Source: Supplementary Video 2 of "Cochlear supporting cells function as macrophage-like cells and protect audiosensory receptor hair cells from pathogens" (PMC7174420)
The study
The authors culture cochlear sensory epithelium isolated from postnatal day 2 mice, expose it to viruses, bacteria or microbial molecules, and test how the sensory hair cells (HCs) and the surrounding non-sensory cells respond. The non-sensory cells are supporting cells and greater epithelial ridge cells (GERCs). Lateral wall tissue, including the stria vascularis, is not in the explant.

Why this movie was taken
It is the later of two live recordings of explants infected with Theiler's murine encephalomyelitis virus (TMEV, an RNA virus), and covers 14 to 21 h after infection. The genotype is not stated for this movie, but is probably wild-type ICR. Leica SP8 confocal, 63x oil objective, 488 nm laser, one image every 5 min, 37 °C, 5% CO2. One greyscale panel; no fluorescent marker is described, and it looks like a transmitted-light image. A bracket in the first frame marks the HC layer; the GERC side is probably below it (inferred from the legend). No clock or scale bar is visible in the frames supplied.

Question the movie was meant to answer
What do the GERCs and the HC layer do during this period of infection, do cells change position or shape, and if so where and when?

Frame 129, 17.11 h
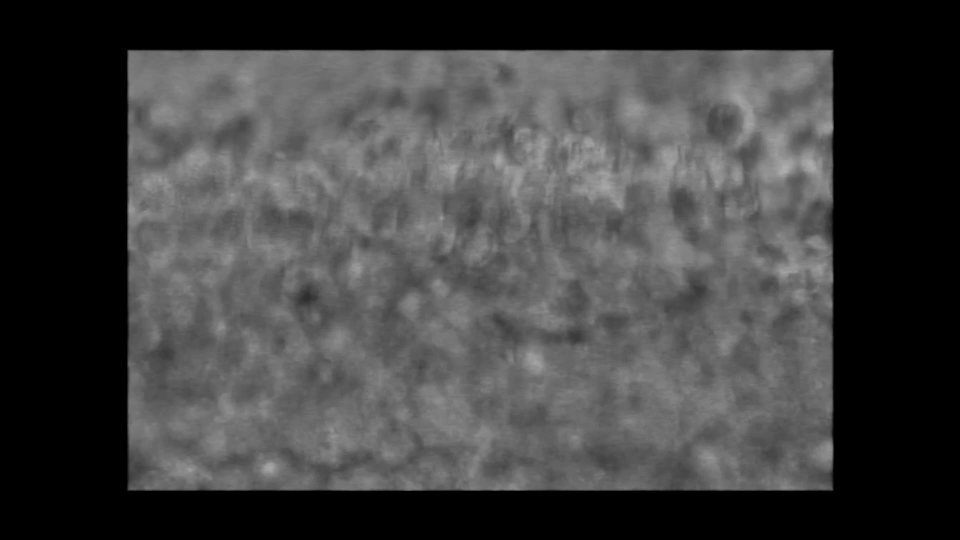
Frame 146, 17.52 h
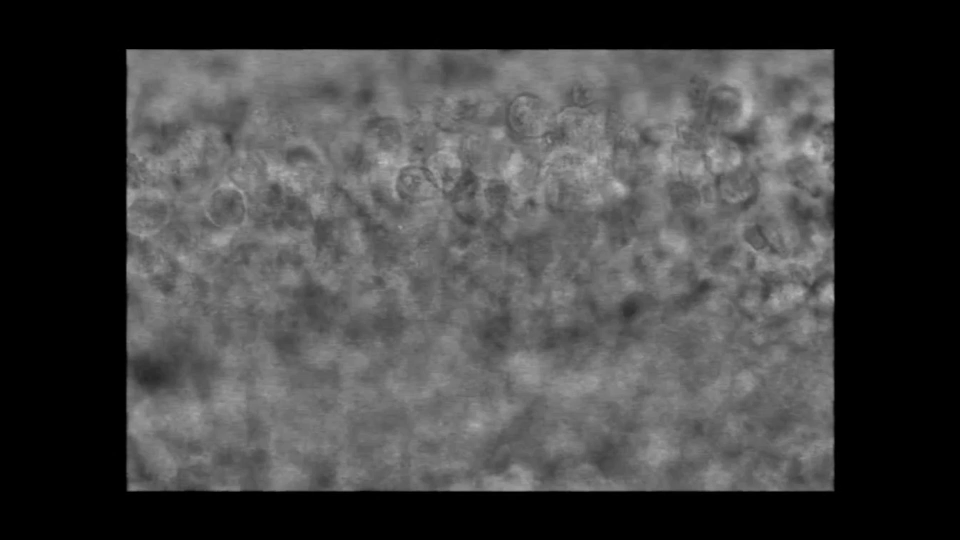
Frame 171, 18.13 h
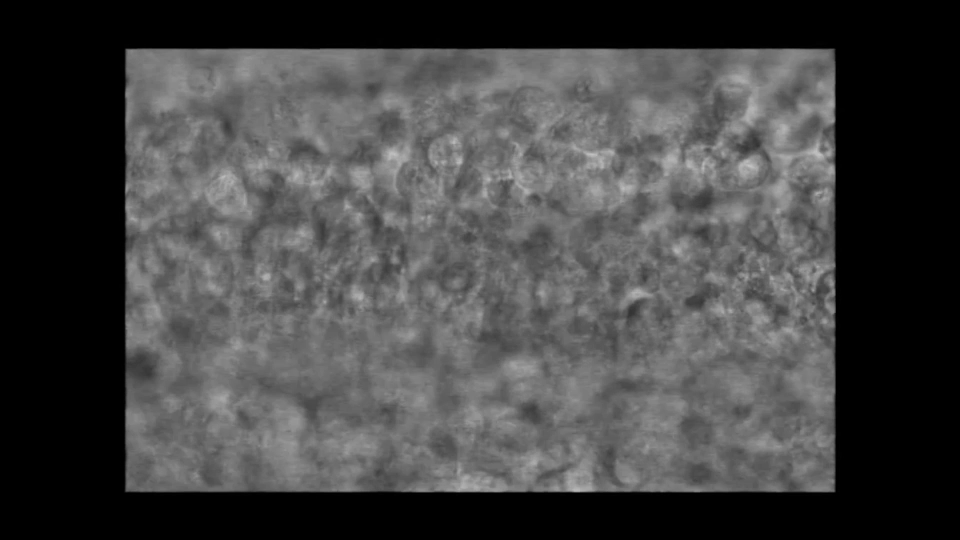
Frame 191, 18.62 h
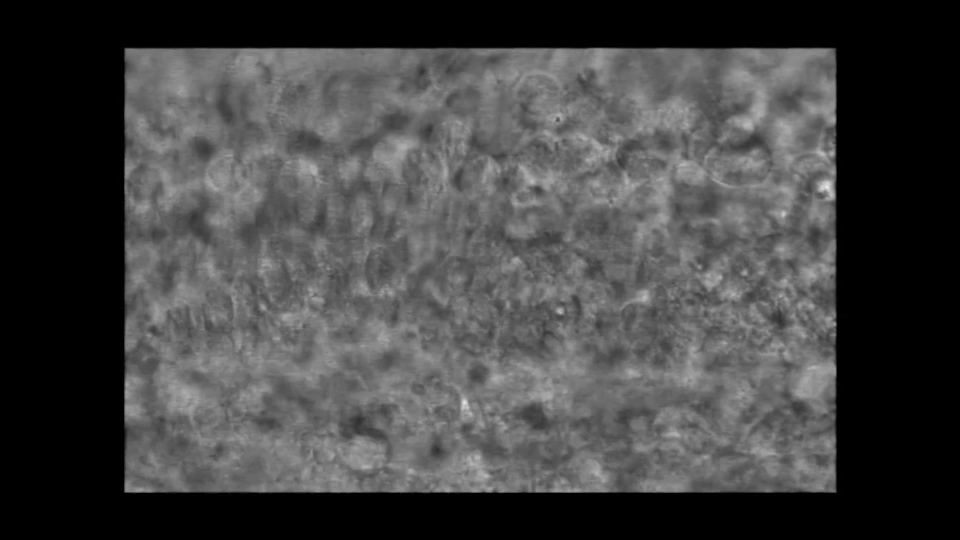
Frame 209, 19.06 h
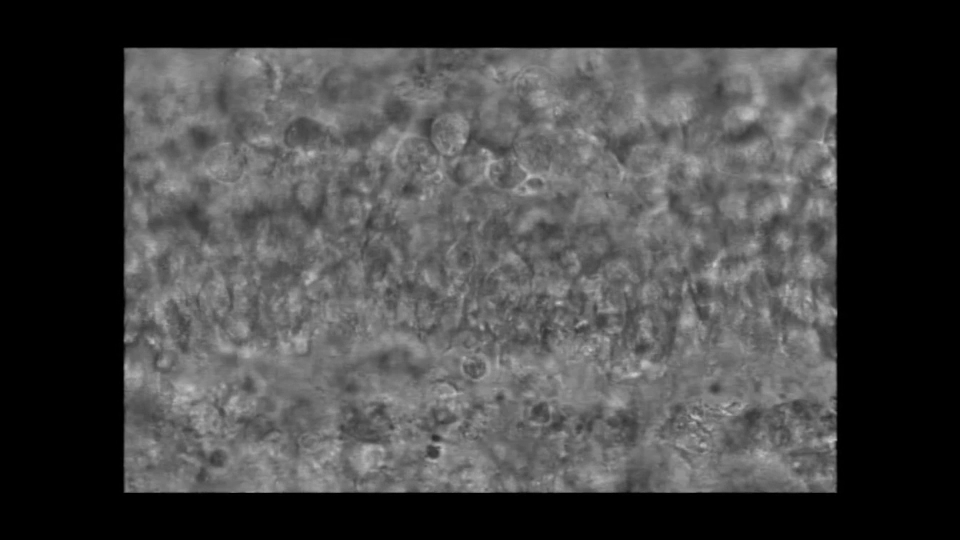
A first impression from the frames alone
The epithelium moves outward as a gradient, with the HC layer leading and the border tissue following. Seen: from about 16.87 to 19.8 h the HC layer moves away from the GERC side by about one and a half cell diameters, the inner border by nearly one, and bodies on the far GERC side hardly at all. A sphere beyond the outer edge travels the same way. GERCs crawling onto stationary HCs would move the border while the HCs stayed still, so this pattern does not fit that simple picture. Inference: lost supporting-cell anchorage may release the HC band, GERCs may push it from behind, or the lateral edge may contract and pull both. The speed also varies (fast, slow at 17.5-18.1 h, fast again), which could reflect stick-slip release of attachments. Progressive tilt of the thick epithelium could add apparent movement.

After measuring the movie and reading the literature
Infected inner-ear tissue slides outward in two bursts
In one virus-infected piece of cultured mouse inner ear, starting about 17 hours after infection, the sensory-cell band and the tissue outside it slid outward together in two bursts while the far inner side hardly moved; what pulled or pushed it was not tested.

The tests that would settle the cause cannot be run here: there is no z-stack, no labelled HCs or GERCs, no mock movie and no force test, and only one explant was filmed.

The motion itself is clear. After removing a slow display zoom, the HC and outer rows moved outward about 60 px between frames 118 and 240 (16.84-19.81 h), the inner border 41, the near GERC side 31 and the far GERC side 8. With rounded cells about 40 px across by eye, that is about 1.5, 1.0, 0.8 and 0.2 diameters. The HC row outran the far side in 15 of 15 columns in each burst, and outran the border by over 2 px in 14 of 15. Artificial shifts were recovered exactly.

Timing is distinct. Relative outward motion beyond 0.5 px occurred in 0 of 35 steps before frame 118, 8 of 8 in the first burst, 0 of 5 in the pause, 25 of 25 in the second burst and 1 of 14 afterwards. All rows began together, so the HC layer leads in distance, not in time. The near GER clearly joined only in the second burst: 8 of 15 columns, then 15 of 15. The inner edge of the rough tissue receded in 14 of 15 columns between frames 203 and 243.

I infer retraction of a loosened, connected sheet, at about 50%. The paper shows adhesion transcripts at 0.16-0.46 of mock after TMEV and, at 24 h, cells on the HC layer beside an empty GER. A push from GERCs fits the first burst poorly, because tissue behind the HC band was stretched.

Several results speak against a simple version. The outermost rows moved less than the HC rows, so the outer side was compressed. The second burst was uneven, about 45 px on the left and 30 on the right. Far-side patches moved slightly the other way. The picture blurs before onset, there is a splice or refocus at frames 145-150, and new planes come into focus later; focus change correlates with step size over the whole movie (0.42) but weakly inside the window (0.20). In fixed explants at 16-19 h, HC rows look ordered and GERCs form separate clumps. The earlier movie is the same field, moving the opposite way.

The paper describes GERCs migrating over the HC layer; I found no report of the HC band and outer tissue moving too. Collective shear, contractile detachment and mass loss of infected foci are known, so this is a new case of a known kind.

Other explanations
1. GERCs push the HC band, about 15%. For: compression outside the HC band. Against: in burst 1 the HC row outran the border in 14 of 15 columns and near GER did not clearly outrun the far side (8 of 15), so the zone behind was stretched.
2. Tilt, curling or focus as the main cause, about 20%; likely a contributor. For: blur just before onset and streaks at 16.8-17.2 h; GERC side comes into focus from 18.6 h; whole-movie correlation of step size with absolute sharpness change 0.42. Against: inside the window it is 0.20, signed 0.04; large focus steps 108-113, 153-155 and 158-160 gave no outward shift. A z-stack is needed and missing; the receding edge could itself be partly focal.
3. Stage drift as main cause, under 5%: about 50 px difference within one image.
4. Single GERCs crawling over stationary HCs as a full account, about 10%. For: fixed images in Figs 2, 3, 6. Against: features at HC rows moved most. It survives if the features in focus there were GERCs over unseen HCs; labels would be needed.
Stick-slip: two bursts and a pause are seen; release of attachments is untested, and n is one pause.

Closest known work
Nearest: PMC7174420 (source, opened): same movie and same upward direction, read as GERC migration; left as new are HC/outer co-movement, its gradient and two-burst timing.
PMC8629241 (passages read): follow-up from the same topic, repeats SC/GERC migration and HC death; the passages give no tissue displacement.
PMC7550578 (passages read): uninfected embryonic cochlear explants show tissue-wide shear and sliding Hensen cells; differs in direction, age and no virus.
PMC6398478 (passages read): epithelial monolayers pull off their wall by contraction, blocked by blebbistatin; different tissue, no virus.
PMC11852777 (passages read): measles-infected airway foci detach en masse; different virus and geometry.

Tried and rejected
Display zoom: real, small, removed. Blur bias in tracking: rejected. Pure drift: rejected by the gradient within one image. HC layer leading in time: rejected, onset is common. Smoothest-row measure of the bare strip hit its search limit in several columns; replaced by the edge measure in a check. A first tracking script gave no output, replaced by checks. Literature searches found no infected cochlear explant with measured sheet displacement.

